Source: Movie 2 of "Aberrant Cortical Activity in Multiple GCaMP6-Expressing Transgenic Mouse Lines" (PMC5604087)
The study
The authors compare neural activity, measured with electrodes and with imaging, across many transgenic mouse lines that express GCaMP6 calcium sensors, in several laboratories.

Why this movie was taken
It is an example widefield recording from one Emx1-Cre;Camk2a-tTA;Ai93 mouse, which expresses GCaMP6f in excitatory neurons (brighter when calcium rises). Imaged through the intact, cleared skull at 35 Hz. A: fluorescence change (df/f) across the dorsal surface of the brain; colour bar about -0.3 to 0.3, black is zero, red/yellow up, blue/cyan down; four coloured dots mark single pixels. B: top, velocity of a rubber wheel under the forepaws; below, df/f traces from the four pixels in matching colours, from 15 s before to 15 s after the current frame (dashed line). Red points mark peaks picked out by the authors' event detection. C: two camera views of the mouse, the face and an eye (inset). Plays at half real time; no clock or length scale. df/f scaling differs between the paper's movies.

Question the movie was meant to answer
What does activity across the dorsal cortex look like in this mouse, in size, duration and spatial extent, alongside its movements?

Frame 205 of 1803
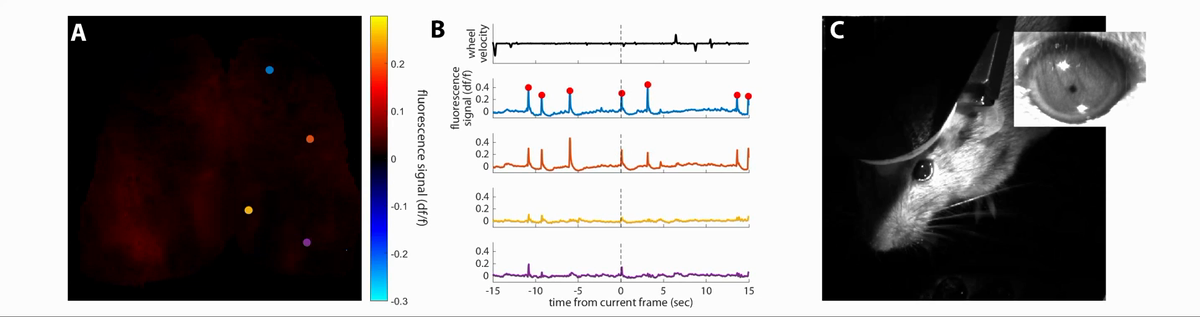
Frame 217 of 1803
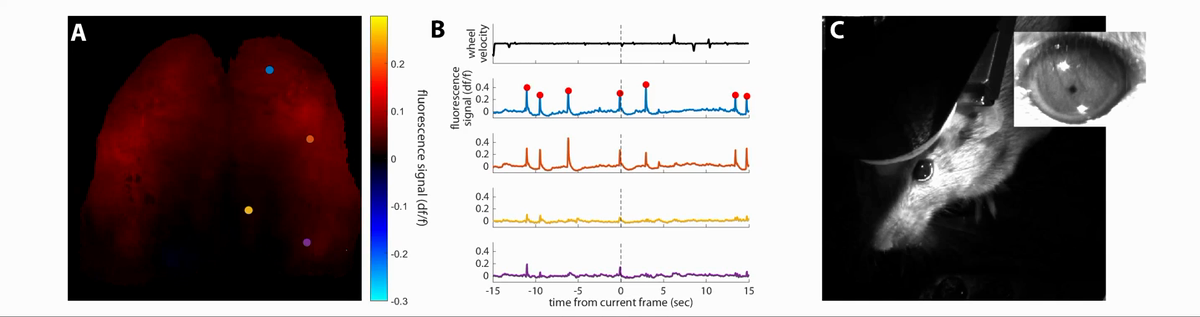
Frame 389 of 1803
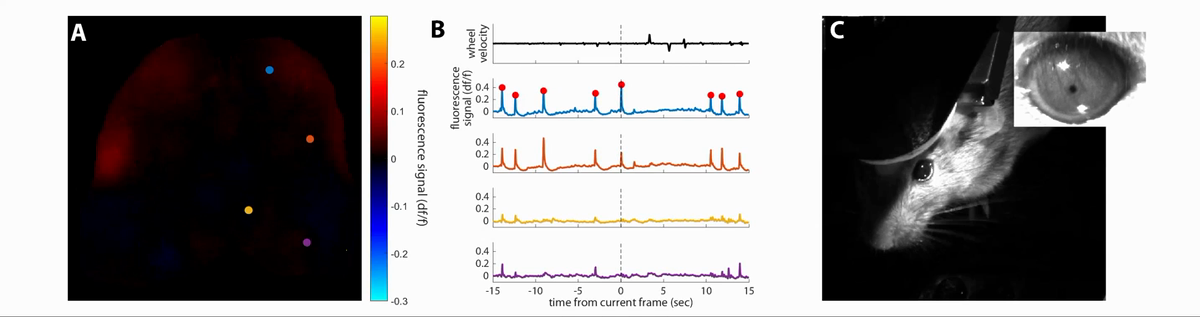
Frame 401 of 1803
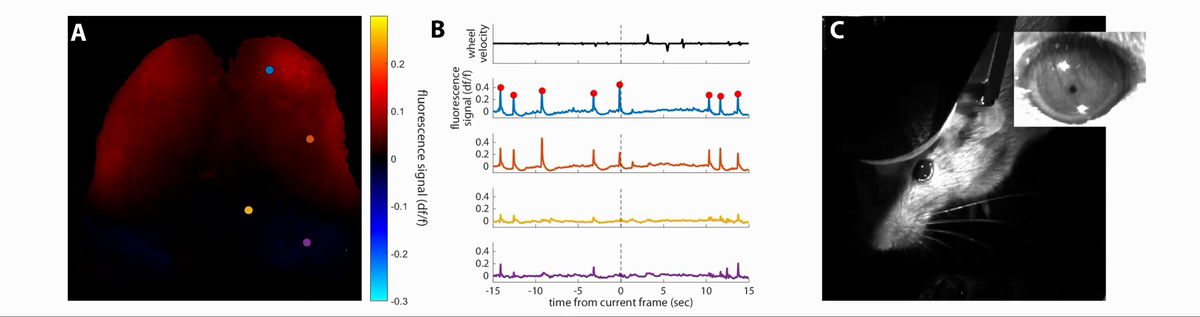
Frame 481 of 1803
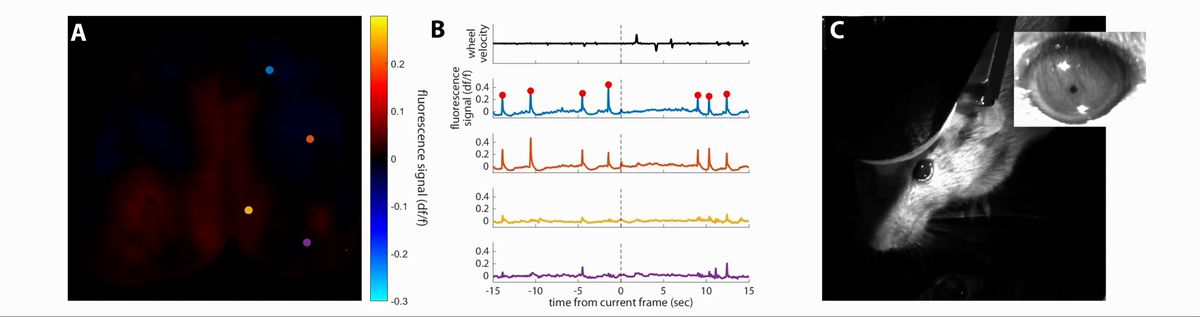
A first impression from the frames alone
Each cortical burst is tied to a brief facial movement, often after a quieter face. Seen: whiskers and snout shift around all six bursts, while the wheel is still or nearly still. Earlier measurements in the notes found the face quieter than usual on average in the 0.3 s before bursts, and moving more than usual in the 0.13 s after every peak. Established: cortical discharges can be accompanied by myoclonic twitches, and facial movement can also drive broad cortical activity. Inference: the quiet-then-twitch order fits a motor output of the discharge better than ordinary whisking, but at 17.0 s movement starts about 0.1 s early, so direction is unresolved.

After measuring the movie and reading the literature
Cortical flashes often come with whisker jerks
In two recordings from calcium-sensor mice, facial movement was in the top quarter of its range at 11 of 12 abnormal cortical flashes (top tenth at 7 of 12), although the paper says these events have no obvious behavioural sign; which comes first cannot be told.

Mice carrying Emx1-Cre, Camk2a-tTA and Ai93 show large, brief calcium flashes over frontal and lateral cortex that the authors liken to interictal spikes. The first reader proposed that each of six such bursts is tied to a facial twitch, often after a quieter face, and leaned towards motor output.

What went against this comes first. In Movie 2 the mouse whisks almost constantly. Judged by the same measure at other times, lower-face motion is in the top tenth at only 1 of 6 bursts, though in the top quarter at 5 of 6. Many other movements are as large and look alike. The quiet period is borderline (p=0.045) and absent in Movie 1 (p=0.26). Smaller flashes carry no extra movement. The order of onset is unresolved: lower-face motion starts after the calcium rise in 4 of 12 bursts, with it in 5 and before it in 3; in Movie 2 none start after.

What stands is the coupling. Movement at the six Movie 2 bursts exceeds that at shifted burst times (p=0.0025; p=0.0026 for a whisker component fitted without the bursts), and forward whisker sweeps are visible at five of six. Movie 1, same genotype and a quieter face, is an independent test: 6 of 6 bursts have top-tenth whisker, snout and lower-face motion. Together that is 11 of 12 in the top quarter and 7 of 12 in the top tenth. The joint alignment has p about 1e-5, mostly from Movie 1. A static patch of the face video does not flash.

Motor output remains the likeliest cause, at about even odds. Largest motion follows the calcium rise in 9 of 12; 20 of 20 strong facial movements outside bursts brought no burst-sized signal; and frontal stimulation is known to evoke whisker protraction at 40-60 ms (PMC5798595). A shared trigger fits nearly as well. Sampling at 67 ms, undocumented camera synchronisation and slow calcium signals prevent a decision, and no intervention was made. Cause and mechanism are untested.

The paper says the events have no obvious behavioural manifestations, and Figures 1, 2, 3, 5 and 6 plot no movement. The nearest opened work, PMC5550430, links picrotoxin-induced discharges to pupil dilation and running. New here is only the facial coupling in this line. The claim covers twelve bursts in two movies; whether they are two animals is not stated. Its use is as a caution that these events may not be behaviourally silent.

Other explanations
1. A common trigger (arousal or a subcortical twitch) produces both: 30%. For: fur and eye also move; similar jerks occur without bursts; no consistent onset order. Against: comparable jerks leave frontal df/f low in 20 of 20 cases. Not excluded.
2. Movement or its sensory return triggers the burst: 12%. For: motion begins before the df/f rise in 3 of 12 (lower face) and in 5 of 6 for the Movie 2 whisker box, where background whisking makes onset hard to define; bursts at 17.0 s (Movie 2) and 10.6 s (Movie 1) follow ongoing whisking. Against: movement is not sufficient; largest motion follows in 9 of 12.
3. Chance overlap with near-constant whisking: 5%. For: Movie 2 alone, 1 of 6 in the top tenth. Against: 6 of 6 in Movie 1 and the joint shift test.
4. Light leak or movement artefact: 3%. Against: static patch; infrared filter on the paper's eye camera; LFP counterparts recorded separately (Fig. 2).

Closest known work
Nearest opened: PMC5550430 (passages): picrotoxin in mouse V1, widefield GCaMP plus LFP; epileptiform events come with pupil dilation and running, smaller and briefer for interictal events. Same: behavioural correlate of interictal discharges under widefield imaging. Differs: drug-induced, visual cortex, no facial jerk in the passages read.
PMC5798595 (opened, passages): frontal optogenetic stimulation evokes bilateral whisker protraction at 40-60 ms; barrel cortex gives contralateral retraction at 20-40 ms. Same: whisker output from areas that burst. Differs: artificial stimulation, no epilepsy.
PMC5604087 (opened; source): same events; states no obvious behavioural manifestations.
PMC5703029 (abstract only): human facial myoclonic jerks locked to rhythmic cortical EEG.
PMC13326863 (abstract only): spontaneous whisking with subtle body twitches in normal mice; supports the common-trigger rival.
Left as new: brief facial movement coupled to the spontaneous events of this GCaMP line, in two movies. Ten searches found no report of it.

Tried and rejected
- Quiet face as a general precursor: p=0.045 and 0.26; 3 of 12 clearly quiet.
- Exceptional movement at every burst: 7 of 12 in the top tenth; only 1 of 6 in Movie 2.
- Movement starting after the burst: 4 after, 5 tied, 3 before.
- Burst-specific movement form in Movie 2: absent.
- Graded relation with smaller flashes: absent in both movies. Some Movie 1 whisker matches do sit on sub-threshold flashes (frames 154-156 of the kept series), but the test over all was negative.
- My earlier counts of largest motion (7 after, 4 tied, 1 before) used a window skewed to later times; replaced by the symmetric window in a check.

